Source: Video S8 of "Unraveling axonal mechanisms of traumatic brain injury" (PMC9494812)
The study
The authors grow human neurons, differentiated from H9-derived neural stem cells, in microfluidic chambers where only axons cross a flow channel. A syringe pump drives fluid across the axons at right angles to injure them mechanically, and the immediate responses of axon shape, calcium, proteins, cytoskeleton and transport are examined.

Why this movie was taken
It is part of the axonal transport tests. Neurons were transduced with lentivirus carrying APP-GFP, a cargo moved along microtubules; the grey signal is APP-GFP in an axon in the flow channel. Coloured spots and lines are particles and tracks from semi-automated IMARIS tracking; the bar marked "Time" gives the colour scale. Single panel, live confocal, 2 frames per second. The general protocol is about 30 s of basal flow (10 µL/min), 90 s of injury flow (100 µL/min), a brief flow reversal (10 s), then basal flow; exact switch times are not printed. No scale bar is shown.

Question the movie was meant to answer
How do APP-GFP particles move along the axon before, during and after the injury flow, in direction, speed and proportion moving or stationary?

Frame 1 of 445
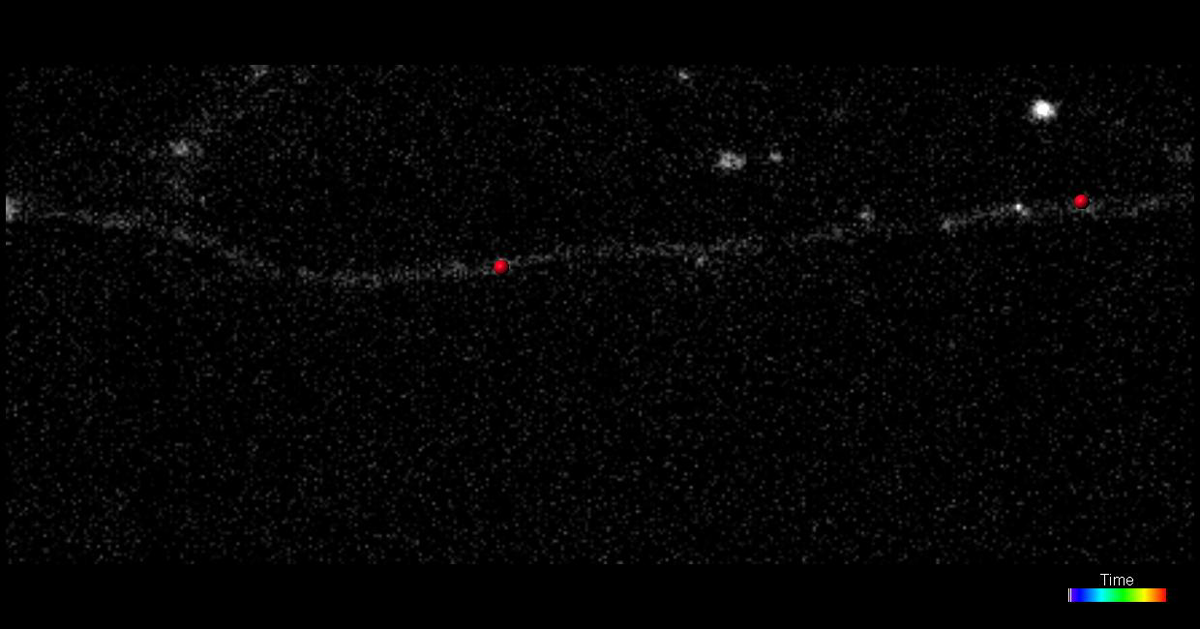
A single human axon crosses the flow channel here, carrying APP-GFP, a membrane protein packaged into vesicles in the cell body. In axons generally, microtubules lie with their plus ends pointing away from the soma. Kinesin-1 carries APP vesicles outward along them, often at a micrometre or more per second, while dynein returns cargo toward the soma. Vesicles that pause may have lost motor engagement or met a break or obstacle in the track. Cargo motion therefore reports the state of motors, microtubules and ATP supply together, and the experiment asks whether fluid drag that bends the axon disturbs it.

By the protocol, the axon should now be under gentle basal flow. It runs as a continuous, gently curved process without obvious swellings, its faint APP-GFP probably combining dim or out-of-focus vesicles with protein in the axonal membrane. Two vesicles have been picked up by the tracking, well apart along the shaft, and a brighter unmarked punctum near one of them may be another carrier. The large bright bodies beside the axon are probably debris or parts of other cells. One frame cannot show which vesicles move, and nothing here identifies the soma side, so anterograde and retrograde cannot yet be assigned.

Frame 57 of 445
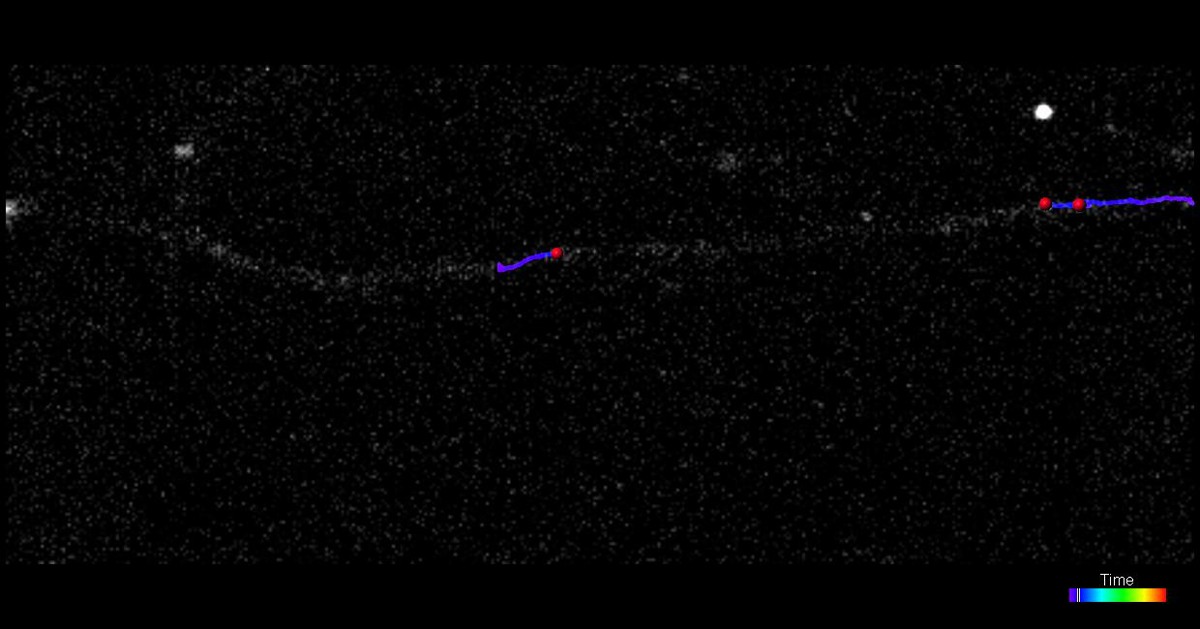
The axon is carrying APP-GFP vesicles in both directions under what should still be basal flow, about 28 s in. The mid-shaft vesicle barely moves for roughly the first 10 s, then runs toward the right-hand part of the axon, fastest at the start and slower later. Another vesicle enters from that end and travels the opposite way with only brief slowing. A third, already there, just jitters until the incoming one reaches it. One then continues past that site, most likely the traveller overtaking a stationary vesicle, though a swap of identities or a handover of movement cannot be excluded.

Opposite movements within one axon, with flow crossing it at right angles, point to motors rather than drift, probably kinesin and dynein on separate cargoes. Which is which remains unknown without the soma side. If it did overtake, the microtubule path there is still usable and the pause belongs to that vesicle. The axon keeps its course, so this is the uninjured baseline.

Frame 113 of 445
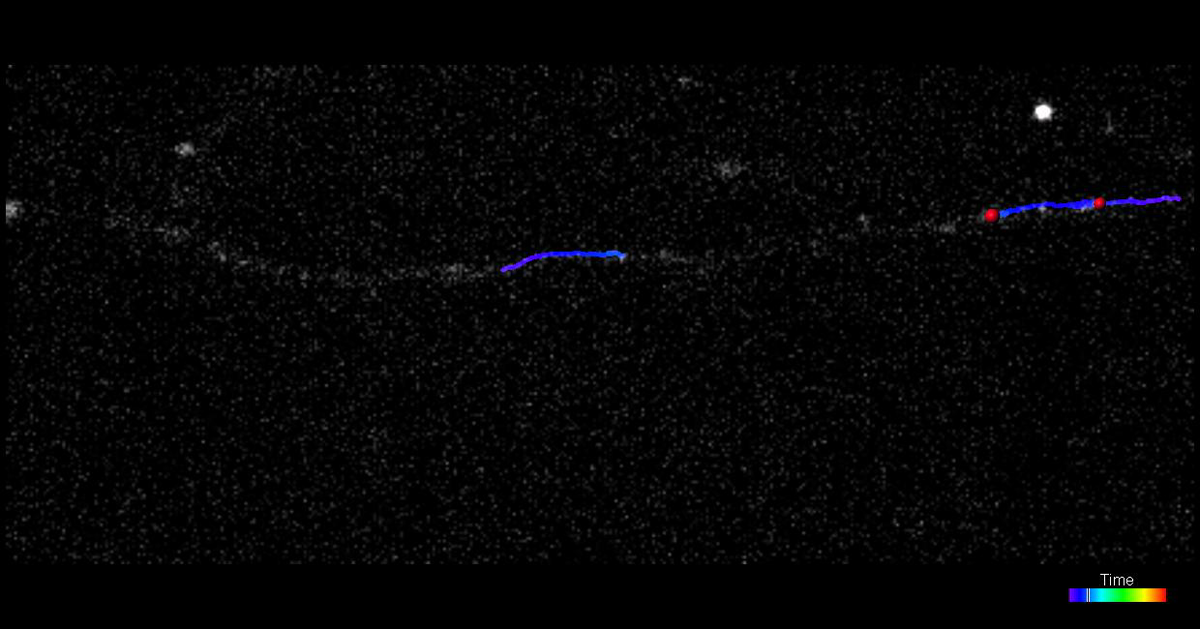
Transport continues in both directions into what should now be injury flow, but the vesicles behave less evenly. The mid-shaft vesicle waits about 5 s, resumes in its original direction, slows, then makes a small further step. Its marker is gone by 56 s, more likely because the dim vesicle was lost to tracking than because it left the axon. The oppositely moving vesicle advances quickly for about 5 s, then slows, nearly stalls and inches on, covering under half its baseline distance. The one it probably overtook, until now jittering in place, shifts the other way, then slips slightly back.

Such stop-and-go motion fits motors on each vesicle detaching, re-engaging or pulling against one another. A general energy failure or microtubule break should stop cargo more uniformly. The axon bends very little: its middle shifts sideways by less than its own width near 54 s, while its left part stays put and nothing swells. That small step may be the first yielding to drag, or a slight focus change, since the image brightens at the same moment. With so few vesicles, one slowing cannot be blamed on injury, since pauses also occurred at baseline.

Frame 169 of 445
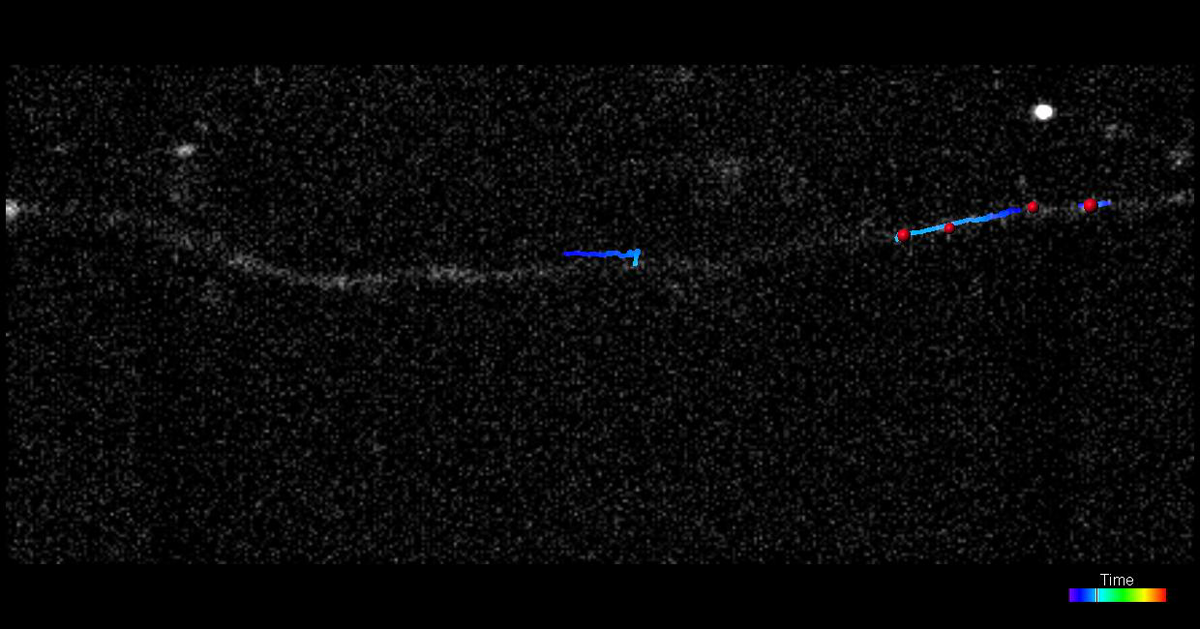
The axon now begins to yield to drag while still supporting long-range transport, roughly midway through the nominal injury flow. From about 75 s its middle sags slowly sideways, by about one shaft width by 84 s, while its left part stays in place and nothing swells. Its shaft looks brighter over the same period, but background rises too, so this is not evidence of APP accumulation.

Most followed vesicles are paused. The vesicle that had nearly stalled only creeps until about 70 s, then runs onward in its original direction for about 10 s, slowing and slipping slightly back by 84 s. On its way it reaches a punctum that had been sitting ahead of it, and a stationary vesicle is now tracked at that spot. Passage is likely, though another exchange of identities cannot be excluded. The pause was therefore reversible, probably through motor re-engagement, and this stretch still has usable microtubules and ATP.

The vesicle nearer the right-hand end only jitters. The mid-shaft vesicle is re-detected for a few seconds at a time, supporting a tracking loss earlier, and inches forward; its last step, across the original axon line, follows the sagging shaft rather than motor travel.

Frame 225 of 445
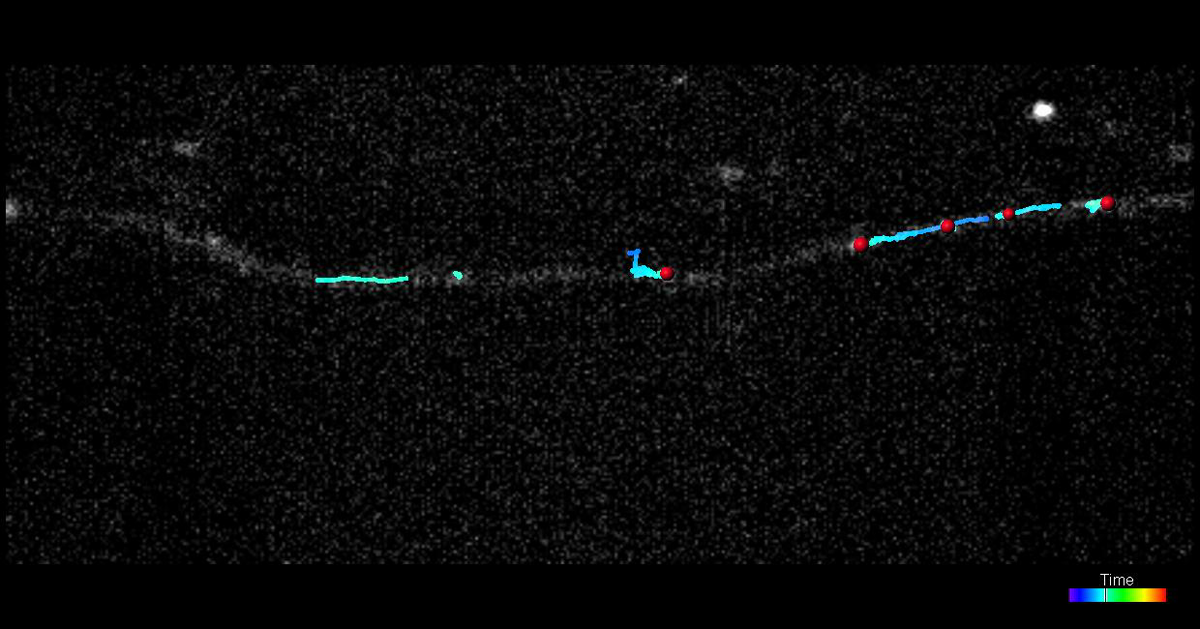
About 112 s in, near the end of the nominal injury flow, the axon still supports fast transport while its middle keeps sagging slowly, though most tracked vesicles creep, jitter or reverse. A newly detected vesicle in the left part of the shaft runs toward mid-shaft in under 5 s, covering nearly three times what the mid-shaft vesicle gains in the whole interval. This stretch therefore still has working motors and ATP. A second vesicle, detected farther along while the runner is still behind it, holds its place, so paused and moving cargo share this stretch.

The vesicle tracked behind the leftward traveller moves right, reverses left past its start, then edges back. Its closest neighbour holds still, so the shaft is not simply sliding; opposing motors probably alternate on this cargo. The leading vesicle only creeps leftward, and the rightmost shifts outward late.

The mid-shaft vesicle rides on the displaced shaft and inches right. The sag has grown gradually since about 75 s, to nearly two shaft widths, while the left part and the right-hand end stay in place. The middle of the axon is therefore yielding between firmer supports, and mild bending so far has not stopped fast transport.

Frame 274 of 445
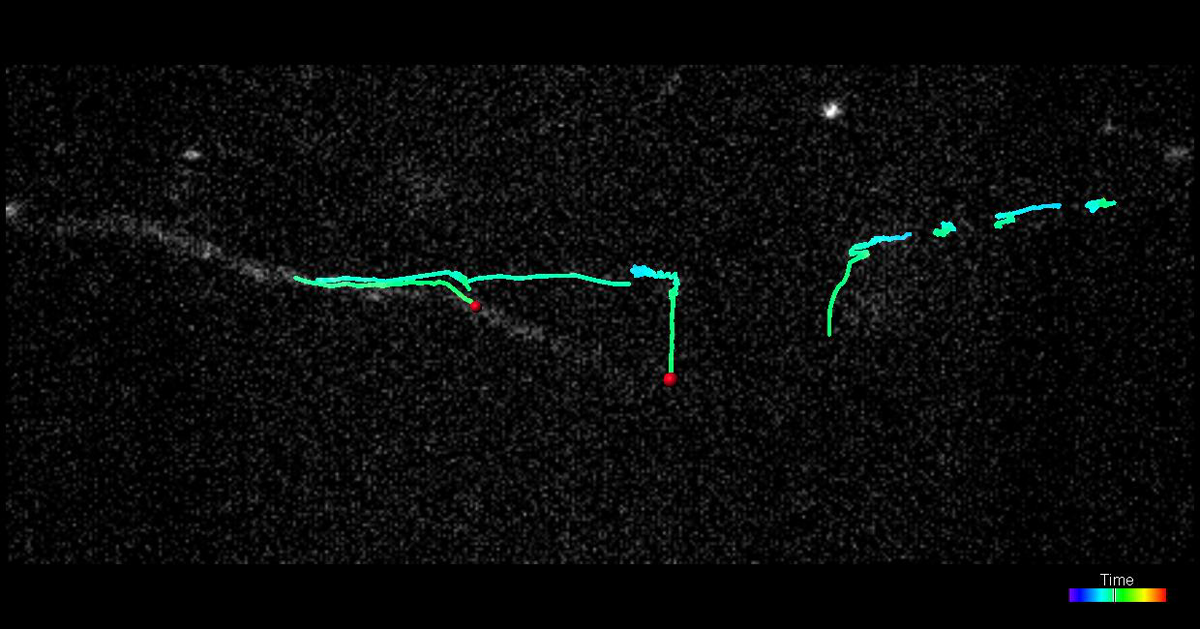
The axon's slow sag gives way to sharp bowing from about 130 s, in the same direction. The mid-shaft vesicle and the leading vesicle to its right are carried mainly across the original axon line, the first almost straight sideways, so the shaft is carrying them rather than motors. The left part near the edge of view holds its course, perhaps through adhesion or support at the channel edge.

At about 133.5 s a hazy bright mass arrives over the right-hand shaft. Within 2 s it shifts inward along the axon together with the round body beside it, and comes to rest near the bend. Material attached to the axon may have been pulled in as slack was drawn from beyond the view; flow-borne debris catching on it is the alternative. Bowing had already accelerated, so this mass probably added load rather than starting it. The right-hand shaft and its vesicles then fade, more likely from defocus or displacement, though breakage cannot be excluded.

Motors still work beside the bend. The earlier runner slows briefly as it passes a stationary punctum, then speeds on, several times faster than earlier runs, and is lost near the mid-shaft vesicle. A second, slower runner reaches the punctum's site at about 136 s. Only one marker remains there, so their identities may have merged.

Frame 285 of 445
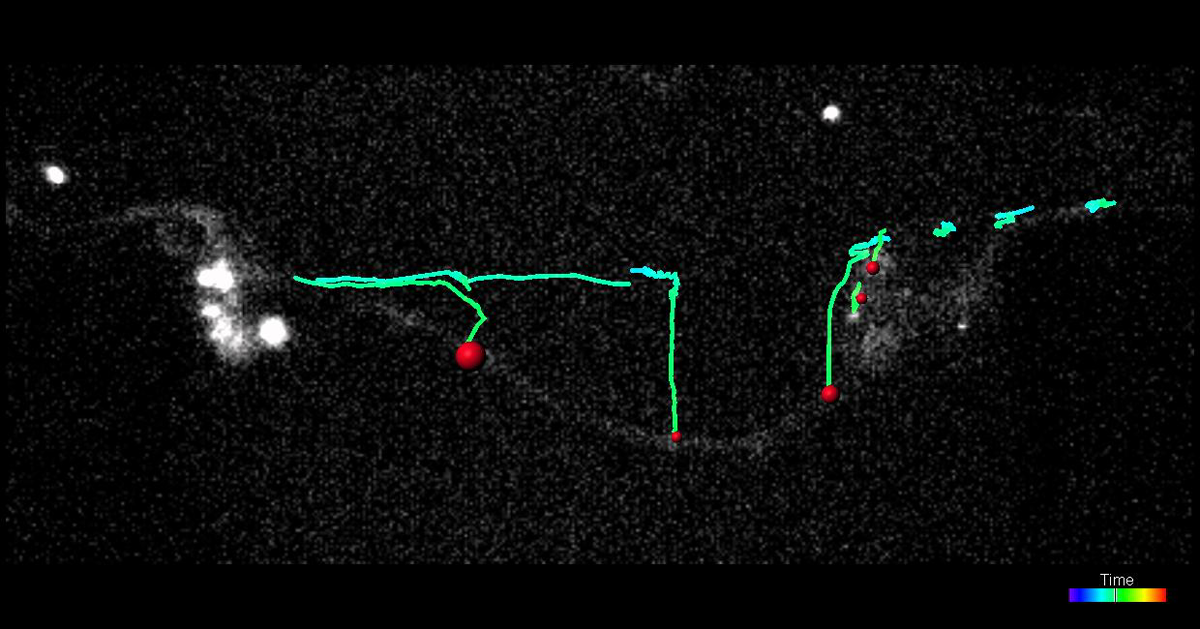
Drag is deepening the axon's bow, but tension probably now nearly balances it. The mid-shaft vesicle travels almost straight sideways until about 140.5 s, then slows sharply, ending about half again as far from its starting line as at 137 s. The leading vesicle, redetected beside the curve, also slows, so the shaft is carrying both. The extra length could come from stretching or slack drawn in from beyond the view.

The rightward runner stops gaining ground and is displaced mainly sideways. Its transport has probably paused. It jumps back a little and sideways at about 140 s, just as a bright mass strikes the left bend, so the shaft may have been tugged there; a tracking error remains possible. The right-hand end reappears on its original course, making breakage unlikely, though the shaft is obscured just beyond the leading vesicle.

The two newly tracked puncta lie within the material that swept onto the right limb and may not be axonal cargo. At the left bend, one bright mass appears and is gone within about 1 s, apparently carried downstream, and a cluster is lodged there by 142 s. This is too abrupt for accumulated APP and is probably flow-borne debris. Its passage shows that flow still runs in the direction of the bow, which makes flow reversal an unlikely cause of the bending.

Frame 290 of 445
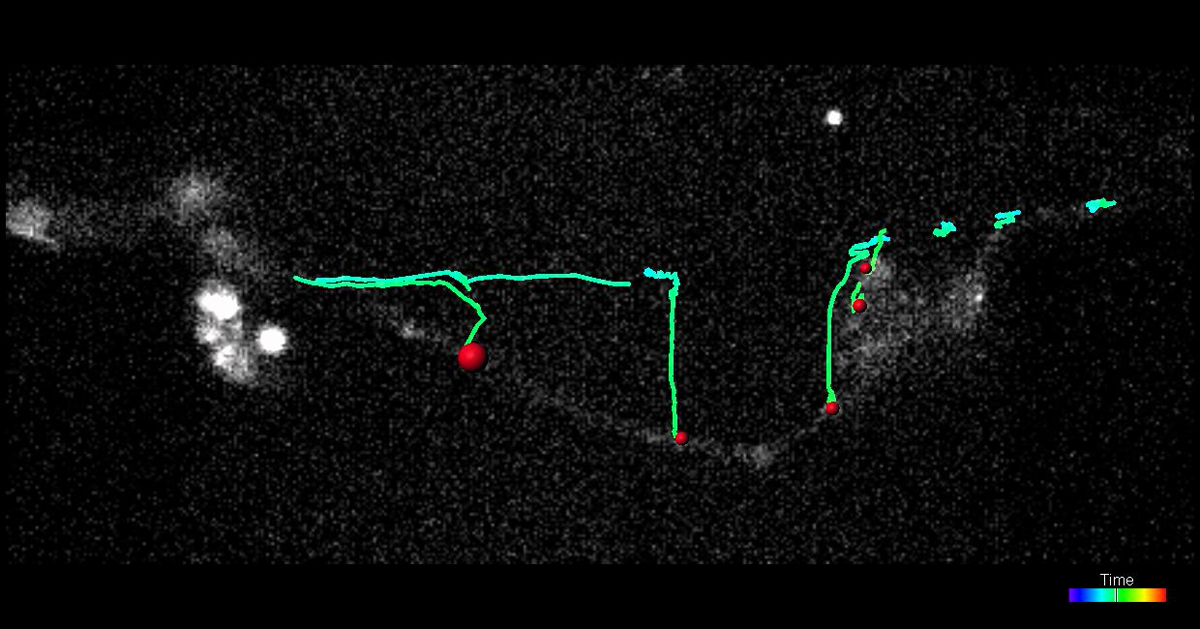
The axon is approaching mechanical balance, with tension and its anchored ends now nearly matching the drag. Over these 2.5 s the mid-shaft vesicle, which had been swept sideways, is almost still. The leading vesicle moves only a little farther out, and the deepest part of the bow narrows toward it, so the remaining give is on the right side of the loop. The shaft stays traceable through the bend.

No directed transport is evident. The former rightward runner holds its place, with a dim punctum behind it, consistent with paused motors, though 2.5 s is too short to call transport arrested. The two puncta in the blurred region only jitter.

At the left bend the bright cluster shifts along the flow within about 1 s, then stops, as if snagged on the axon. Hazy bodies then appear beside it and farther left within single half-second steps, too fast for APP delivered by transport. They are probably flow-borne material or defocused axon, although rapid swelling cannot be excluded.

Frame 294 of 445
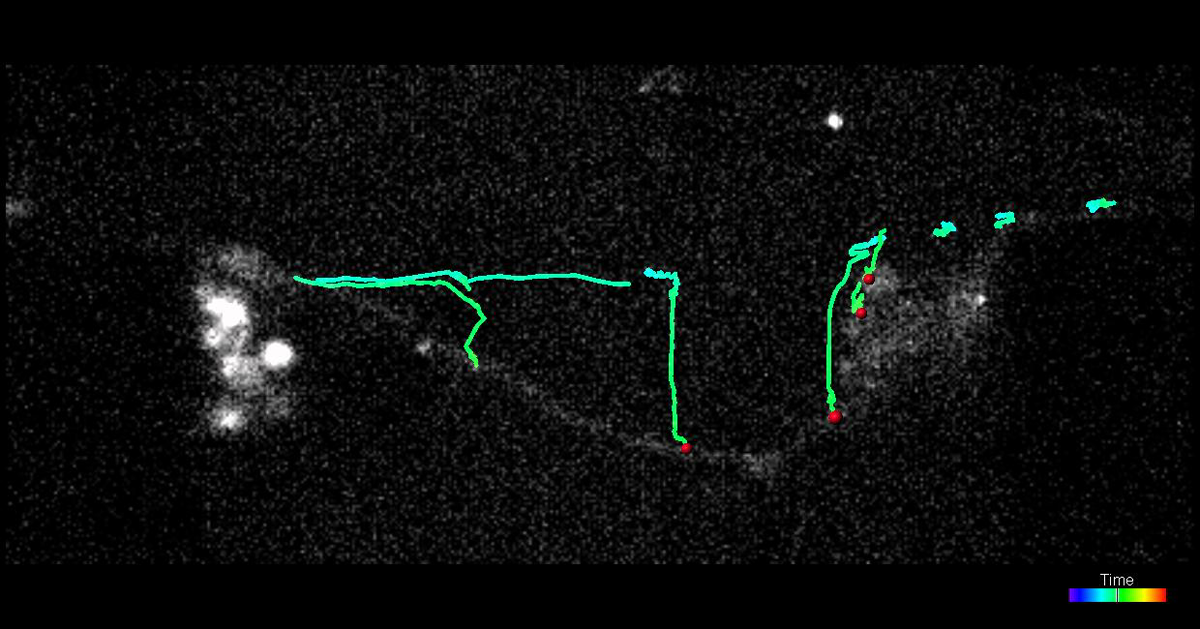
The axon is still giving way slowly under drag, with its loop now moving almost as one piece. Over these 2 s the mid-shaft vesicle, the leading vesicle and the former rightward runner creep a similar small distance, mainly sideways, so the shaft is probably carrying them. A slight shift of the bright body off the axon accounts for part of this. None shows clear motor-driven travel, and the runner's marker loss in the last frame need not mean that its cargo has gone.

At the left bend, the bright cluster and the dim punctum behind the runner jump together downstream and inward during the first half second, then barely creep. This suggests a local slip that fed a little shaft into the loop, so the cluster was less firmly held than I suggested.

The hazy bodies farther left vanish within a second, while another brightens below the cluster. Such turnover favours flow-borne debris over axonal swelling. The shaft left of the cluster is no longer traceable, so its integrity there is unknown.

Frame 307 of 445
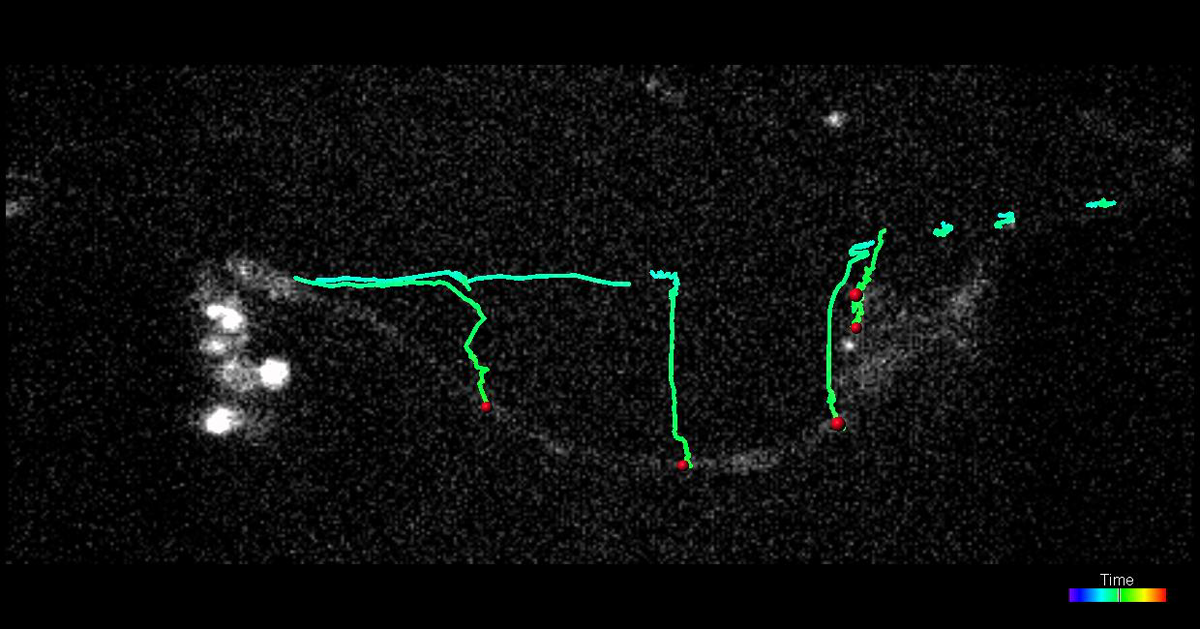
The axon is redistributing its slack as drag continues: the bottom of the bow settles while the left limb keeps sagging. The mid-shaft vesicle creeps downstream until about 150 s and then holds, and the leading vesicle shifts less. The former rightward runner, redetected as expected, moves more than twice as far as the mid-shaft vesicle, almost all of it sideways. The loop has become a rounder U, so it no longer moves as one piece as I described. Extra length was probably drawn from the left or gained by stretching there.

No vesicle shows clear directed transport. The mid-shaft vesicle's slight slip back is too small to assign to motors.

The two tracked puncta by the haze and an unmarked one beside them creep downstream together, so they are being carried passively. The haze now follows a band toward the right-hand shaft and may include the defocused right limb.

The left-hand material largely persists, suggesting snagged debris, although axonal swelling remains possible. The bow, held for over 20 s, fits drag that outlasts the nominal injury flow, with the caught material probably adding to the load.

